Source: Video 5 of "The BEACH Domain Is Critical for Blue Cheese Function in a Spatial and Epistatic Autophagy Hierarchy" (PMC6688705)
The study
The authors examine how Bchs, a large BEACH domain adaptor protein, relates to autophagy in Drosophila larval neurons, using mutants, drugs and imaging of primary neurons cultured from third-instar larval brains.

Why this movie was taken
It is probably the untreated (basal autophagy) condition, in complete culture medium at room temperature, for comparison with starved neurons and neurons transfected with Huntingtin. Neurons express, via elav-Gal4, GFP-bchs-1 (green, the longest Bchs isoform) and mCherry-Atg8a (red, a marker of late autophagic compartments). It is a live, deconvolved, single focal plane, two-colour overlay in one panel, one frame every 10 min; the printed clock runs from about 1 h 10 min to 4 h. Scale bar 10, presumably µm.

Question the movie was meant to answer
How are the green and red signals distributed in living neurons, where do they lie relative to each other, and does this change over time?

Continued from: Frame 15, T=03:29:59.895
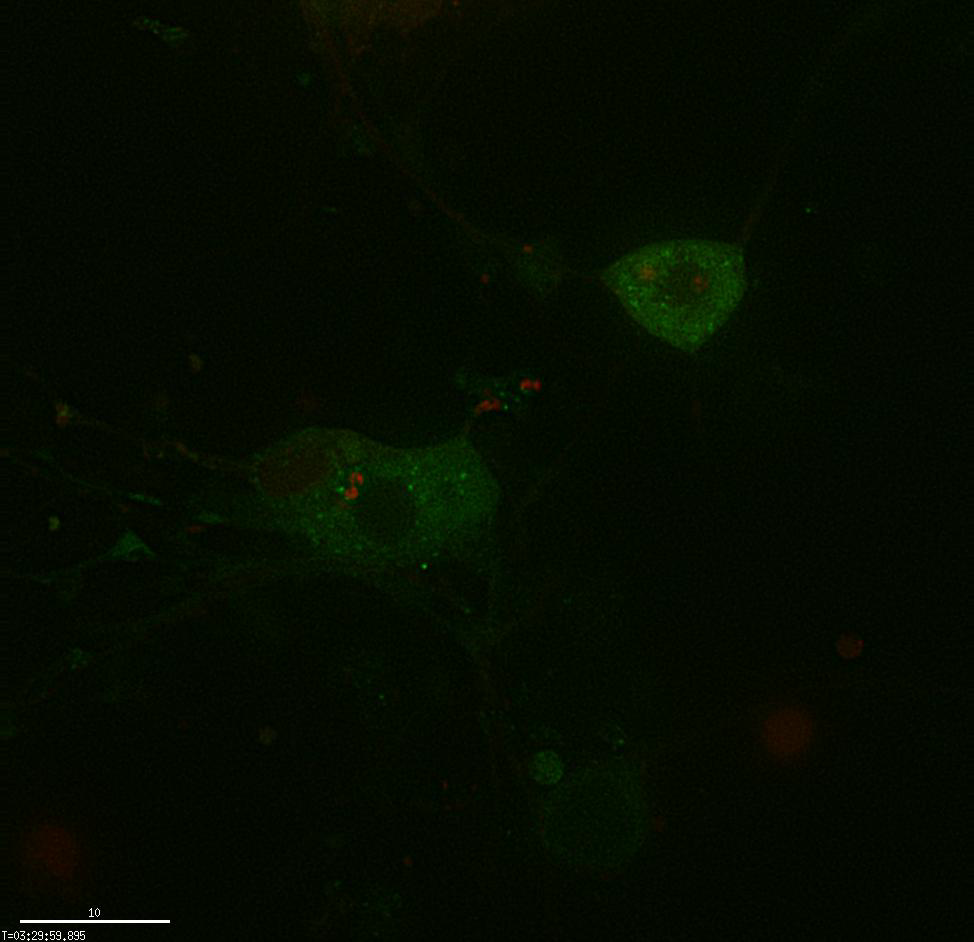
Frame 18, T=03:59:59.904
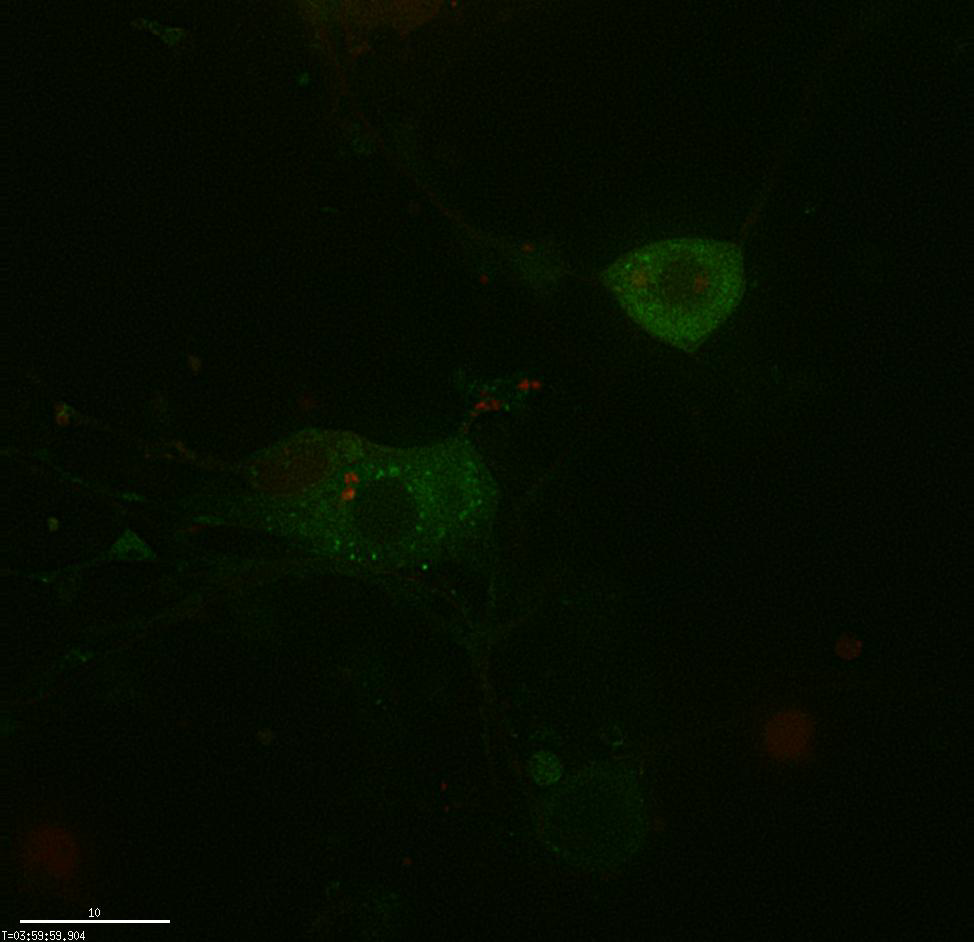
Bchs ends the movie in its most punctate state in the paired somata, still largely apart from the autophagic compartments. By 4 h GFP-Bchs-1 puncta, some larger than before, stand out most strongly from the haze around the central nucleus and along the soma margins, almost all without mCherry-Atg8a, though spots are no more numerous than at 2 h. The isolated neuron goes the other way, its Bchs returning toward an even haze, so assembly may be set cell by cell rather than by a culture-wide stress, though focus may contribute. The puncta could be small aggregates or endosomal vesicles; human ALFY sits on early endosomes in cultured cells [PMC8919339].

A bright punctum beside the Atg8a cluster at 3 h 30 to 3 h 40 min is gone by 3 h 50 min, when another touches the fragment's far Atg8a group, also briefly. By contrast, the punctum beside the fragment's lower Atg8a group is still there at 4 h, eight frames after it appeared and still about half a micrometre away, so proximity can last over an hour without overlap.

The two Atg8a compartments stay distinct bodies joined by a thin bridge through 4 h, favouring lasting contact over fusion. In the isolated neuron, the large compartment is now at about half its 3 h 10 min brightness, through defocus or turnover. Atg8a compartments remain few: Bchs can become more punctate without visible autophagy induction.

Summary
These neurons probably sustain basal autophagy. Atg8a marks a few autophagic compartments per soma, probably including autolysosomes, while Bchs is mostly a cytoplasmic pool that gathers into small puncta. At 1 h 10 min, GFP-Bchs-1 is mainly a haze excluded from nuclei and weakly present in neurites. By 1 h 40 min, puncta lie across the central nucleus from the Atg8a cluster in the paired somata. Between 2 h 10 min and 3 h, puncta repeatedly touch one side of a clustered compartment: one contact recurs at 2 h 20 to 2 h 40 min, though at a changed position, and mixed signal at 2 h 50 min to 3 h is gone by 3 h 10 min. In the fragment, one punctum stays about 0.4 to 0.6 µm from an Atg8a group from 2 h 50 min to 4 h without overlapping it. At 4 h, puncta stand out most in the pair, while the isolated neuron is more even. Atg8a compartments rearrange, and one in the isolated neuron probably travels from the soma's tip to overlie the nucleus, but they do not visibly multiply, so there is no clear autophagy induction. Focus drift and ten-minute sampling prevent firm tracking of most assemblies.

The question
Partly answered. Bchs is largely diffuse with changing puncta, whereas Atg8a occupies a few sparse, longer-lived compartments, often near nuclei. Most puncta lack Atg8a (clear at 1 h 40 min and 4 h). Contacts are local and partial, best seen at 2 h 30 min, never a full coat. In the paired somata, of 178 detections of bright puncta over all frames, 9 lie within 0.35 µm of an Atg8a compartment, against about 6 expected from random placement in the cytoplasm. Dimmer spots give a larger excess, but signal overlap between channels could inflate it, so preferential recruitment is not shown. Over time Bchs becomes modestly more punctate in the paired somata, in contrast rather than in number, without a matching rise in lasting overlap or in Atg8a compartments. The frames cannot separate true turnover from movement through the focal plane, and they show no starved or Huntingtin-expressing neurons for comparison.

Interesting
1. One nucleus in the pair holds diffuse mCherry throughout, about three times its own cytoplasm above background, while its neighbour's nucleus is no brighter than its cytoplasm. That soma also has about twice the cytoplasmic mCherry, so expression explains part of the difference but not the changed ratio. Drosophila Atg8a interacts with nuclear proteins such as Sequoia and YL-1 [PMC7262597], so these neurons may partition it differently; cleaved mCherry could also explain it. The difference is clear, its meaning uncertain. Test with lipidation-defective Atg8a, mCherry alone and starvation.

2. Bchs puncta stand out more in the paired somata by 4 h but not in the isolated neuron. Assembly may depend on each cell's state, such as endosomal activity or protein damage. Confidence is low because of focus and because spot counts do not rise above those at 2 h. Test with fast z-stacks, Rab and ubiquitin markers, and photobleaching recovery.

3. The small fragment keeps two Atg8a groups throughout, joined toward the pair by a stalk with weak mCherry, and holds one Bchs punctum beside its lower group for 70 minutes. If it is a process, it may be a site where autophagic compartments stall before returning to the soma, with Bchs on a neighbouring vesicle. The retention is clear, the stalling and any tether guesses. Test with membrane, endosomal and lysosomal markers, second-scale imaging and dynein knockdown.

